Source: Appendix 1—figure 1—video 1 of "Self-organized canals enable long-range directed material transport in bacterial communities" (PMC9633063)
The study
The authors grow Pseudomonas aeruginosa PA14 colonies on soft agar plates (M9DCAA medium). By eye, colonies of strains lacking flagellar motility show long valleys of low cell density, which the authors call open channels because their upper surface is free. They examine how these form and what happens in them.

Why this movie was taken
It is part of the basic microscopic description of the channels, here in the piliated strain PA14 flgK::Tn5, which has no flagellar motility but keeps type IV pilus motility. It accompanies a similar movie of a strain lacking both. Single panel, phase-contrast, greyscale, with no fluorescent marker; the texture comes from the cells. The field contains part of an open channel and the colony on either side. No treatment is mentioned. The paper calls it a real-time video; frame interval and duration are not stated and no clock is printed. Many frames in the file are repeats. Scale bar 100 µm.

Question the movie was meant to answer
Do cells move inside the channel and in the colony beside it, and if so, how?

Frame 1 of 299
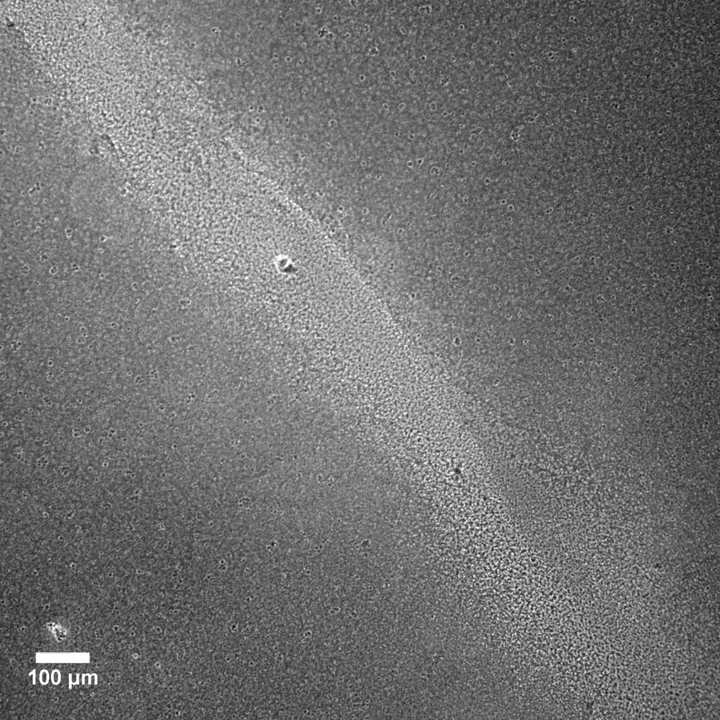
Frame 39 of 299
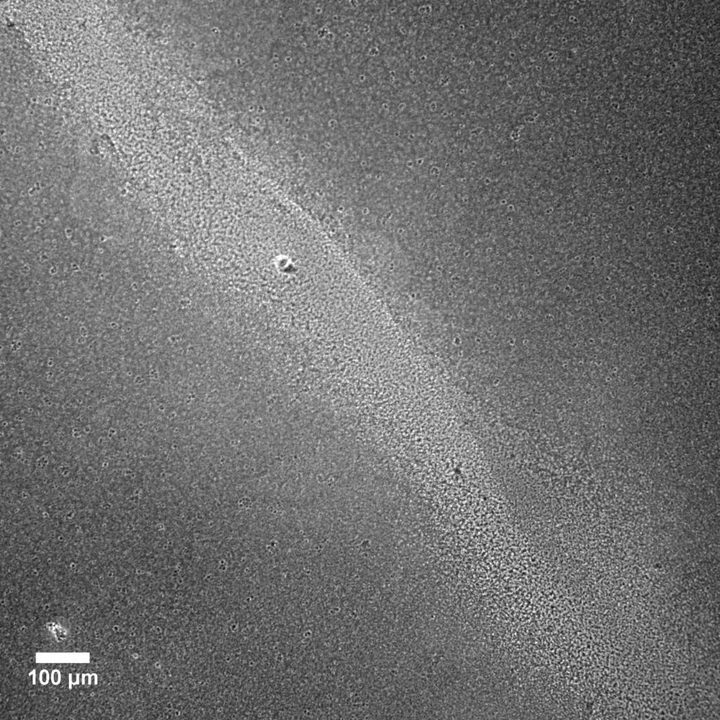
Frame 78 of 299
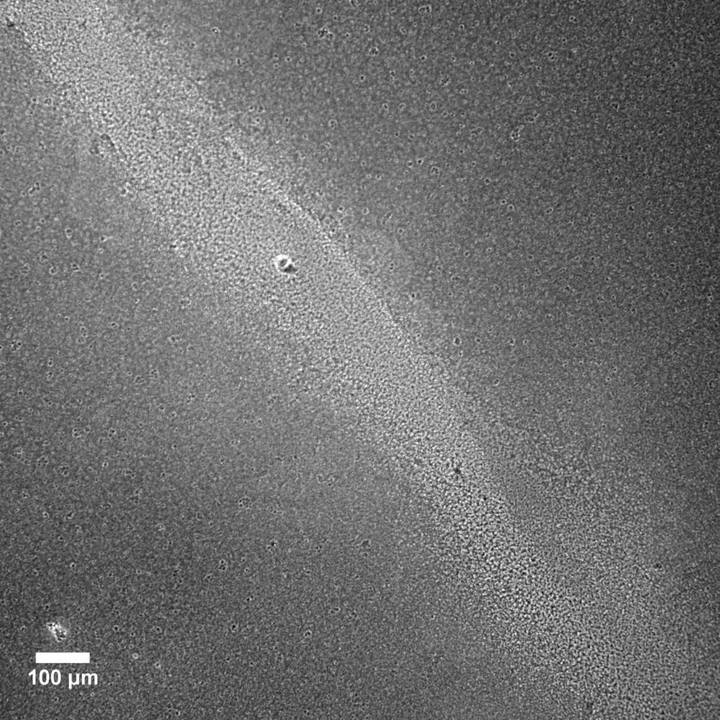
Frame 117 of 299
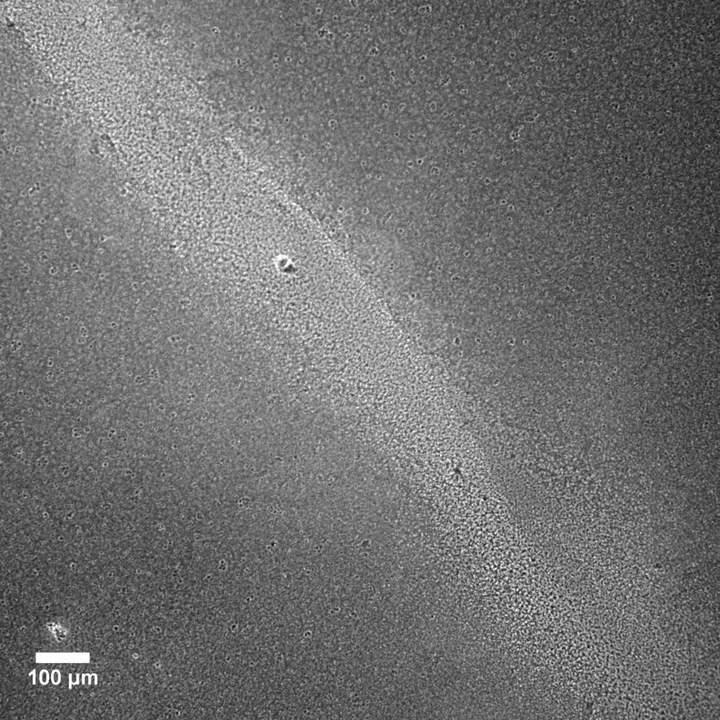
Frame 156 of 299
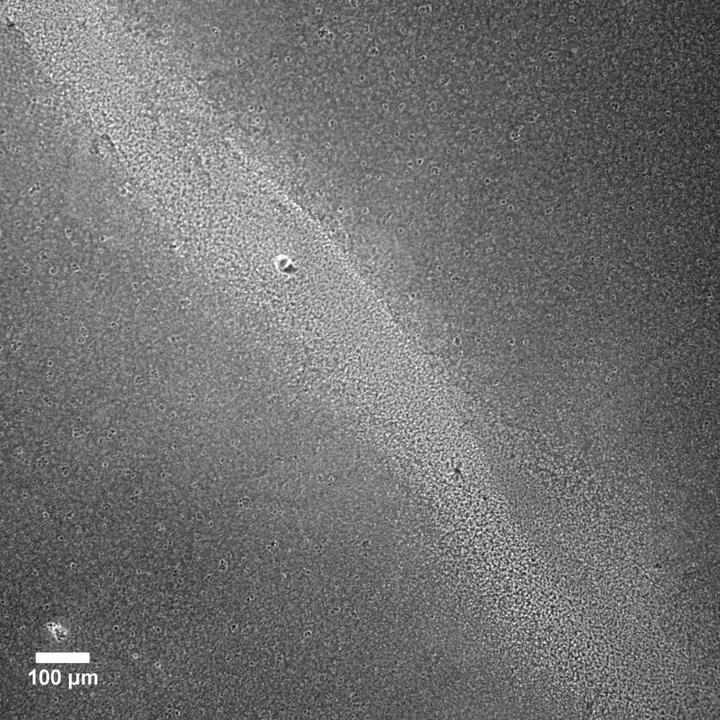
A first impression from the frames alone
Faint rounded fronts of paler lobes creep over the bank without moving the spots they pass. Seen: a pale, rounded lobe next to the crisp border enlarges slowly and its rim becomes less distinct later, while the small dark and ring-like spots around it stay put. The notes put the advance at roughly 20 to 40 µm over the movie, much slower than the stream. Inference: a thin liquid film, probably surfactant-laden, may be leaking sideways out of the channel over packed cells, or the height or wetness of the surface may be changing. This would be a second, lateral transport mode that the background does not describe. An optical cause, such as drifting condensation or a curved surface refracting light, is a real alternative.

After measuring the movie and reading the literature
Slow edges creep over packed, motionless bacteria
In one movie of one bacterial colony, all four faint edges that were tracked creep 15 to 36 µm over packed cells that stay still, in different directions; a moving liquid film is likely but untested.

A bacterial canal is a stream of liquid and cells between thick banks of packed bacteria. In this movie the bank cells are still: drift is at most 0.02 px and texture correlation over the movie is 0.93-0.96. Yet something crosses them.

What was not or could not be tested comes first. No height, tracer, refocusing, humidity or mutant data exist for this field, so the cause is untested. The effect did not repeat in 2 of 2 movies where a pasted copy of the lobe's front would have been visible. The claim is therefore limited to one colony.

Subtracting early from late images reveals narrow curved edges on both banks. Four were tracked and 4 of 4 moved, against 0 of 2 control regions. The lobe the first reader saw advanced about 23 µm away from the channel, and a loop on the opposite bank about 36 µm, also outward. A long edge on the right moved about 19 µm upstream and a wavy edge at lower left about 15 µm upward. Four directions over a fixed background speak against a drifting shadow, lid or stage.

Where the edges passed, the image changed more than in any of 300 control bands, in 4 of 4 cases. Contrast fell clearly at two edges, slightly at one and not at the fourth. On re-checking, the bands contain or adjoin the rim, so this shows passage, not a lasting wet or dry state. Brightness even fell inside the lobe. Broad shading beside three edges suggests a changing surface slope. A moving rim of thin liquid fits best, at about 55%; whether it wets or dries is open, and a blister under the cells is not excluded.

The leak from the canal is supported by 2 of 4 tracked edges only. The other two do not fit, and 7 of 20 detected segments lie 200 µm or more away, though most of those were not tracked. Banks beside a canal are 20-40 µm thick. Slowing, expected of a spreading film, was seen in 3 of 4 edges, the loop being the exception.

The text passages and the figures opened, including the one of this movie, do not mention moving edges; Figure 5A was not opened. The nearest paper opened, PMC10327653, follows a surfactant boundary outside P. aeruginosa tendrils. Edges crossing packed still cells are what is left as new. Profilometry or reflection interference on the bank at controlled humidity, with tracers in the canal, would decide.

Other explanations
1. Within the film reading, retreat (drying or drainage) and advance (wetting) are about equally likely; nothing measured separates them.
2. Also within it, surfactant-laden liquid leaking from the channel: about 15%. For: lobe and loop, 2 of 4. Against: the other 2 edges; banks 20-40 µm thick beside a canal; no contact with the stream seen.
3. Fluid blister or detachment at the agar side: about 20%. For: it would also pass without moving cells sideways. Against: nothing decisive; the movie does not separate upper from lower surface.
4. Condensation, lid, dust or illumination drift: about 10%. Against: four different directions, zero drift, narrow edges. Refocusing was not possible.
5. Rearrangement of cells, pilus-driven or passive: about 10%. For: texture in swept bands changes (0.73-0.83) and inside the loop is 0.87, below controls. Against: 0.925 inside the lobe, spots stay.
6. Compression or repeated frames: about 1%. Against: steady motion through 100 distinct images at 3-8 times the control signal. Other: about 4%.

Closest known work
Nearest: PMC10327653 (passages opened). Same: P. aeruginosa, a liquid surfactant layer whose boundary moves. Differs: that boundary surrounds the tendrils, outside the cells, over hours; here edges cross packed still cells beside a canal. What is left as new: moving edges on immobile banks, seen in one movie.
PMC10540860 (passages opened): review, separate surfactant layer and fluid reservoirs near the swarm edge; no edges on a static bank in the passages read.
PMC12632270 (passages opened): flagella-independent spreading with a fluid wave at the colony margin; the colony itself moves.
PMC4850448 (passages opened): S. aureus draws water from agar and floods the surface; cells drift, unlike here.
PMC4613199 (passages opened): film flow on B. subtilis swarms by beads; motile cells, no edge.
PMC6881698, PMC6491038 (not opened, search openings only): fluid above swarms; film theory.

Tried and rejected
Direction and speed from arrival-time planes for all 20 segments: unreliable on thin segments. Stream speed by correlation: the peak barely moved with lag, so 'much slower than the stream' is not measured here. Absolute edge speed: frame interval unknown; at an assumed 0.1 s per distinct image it would be about 1.5-5 µm/s. Slowing law: indecisive. Contrast loss as evidence for wetting: withdrawn on re-check, because the rim lies in or near the bands. Tween movie as a film control: global changes too large. First call failed on an import.

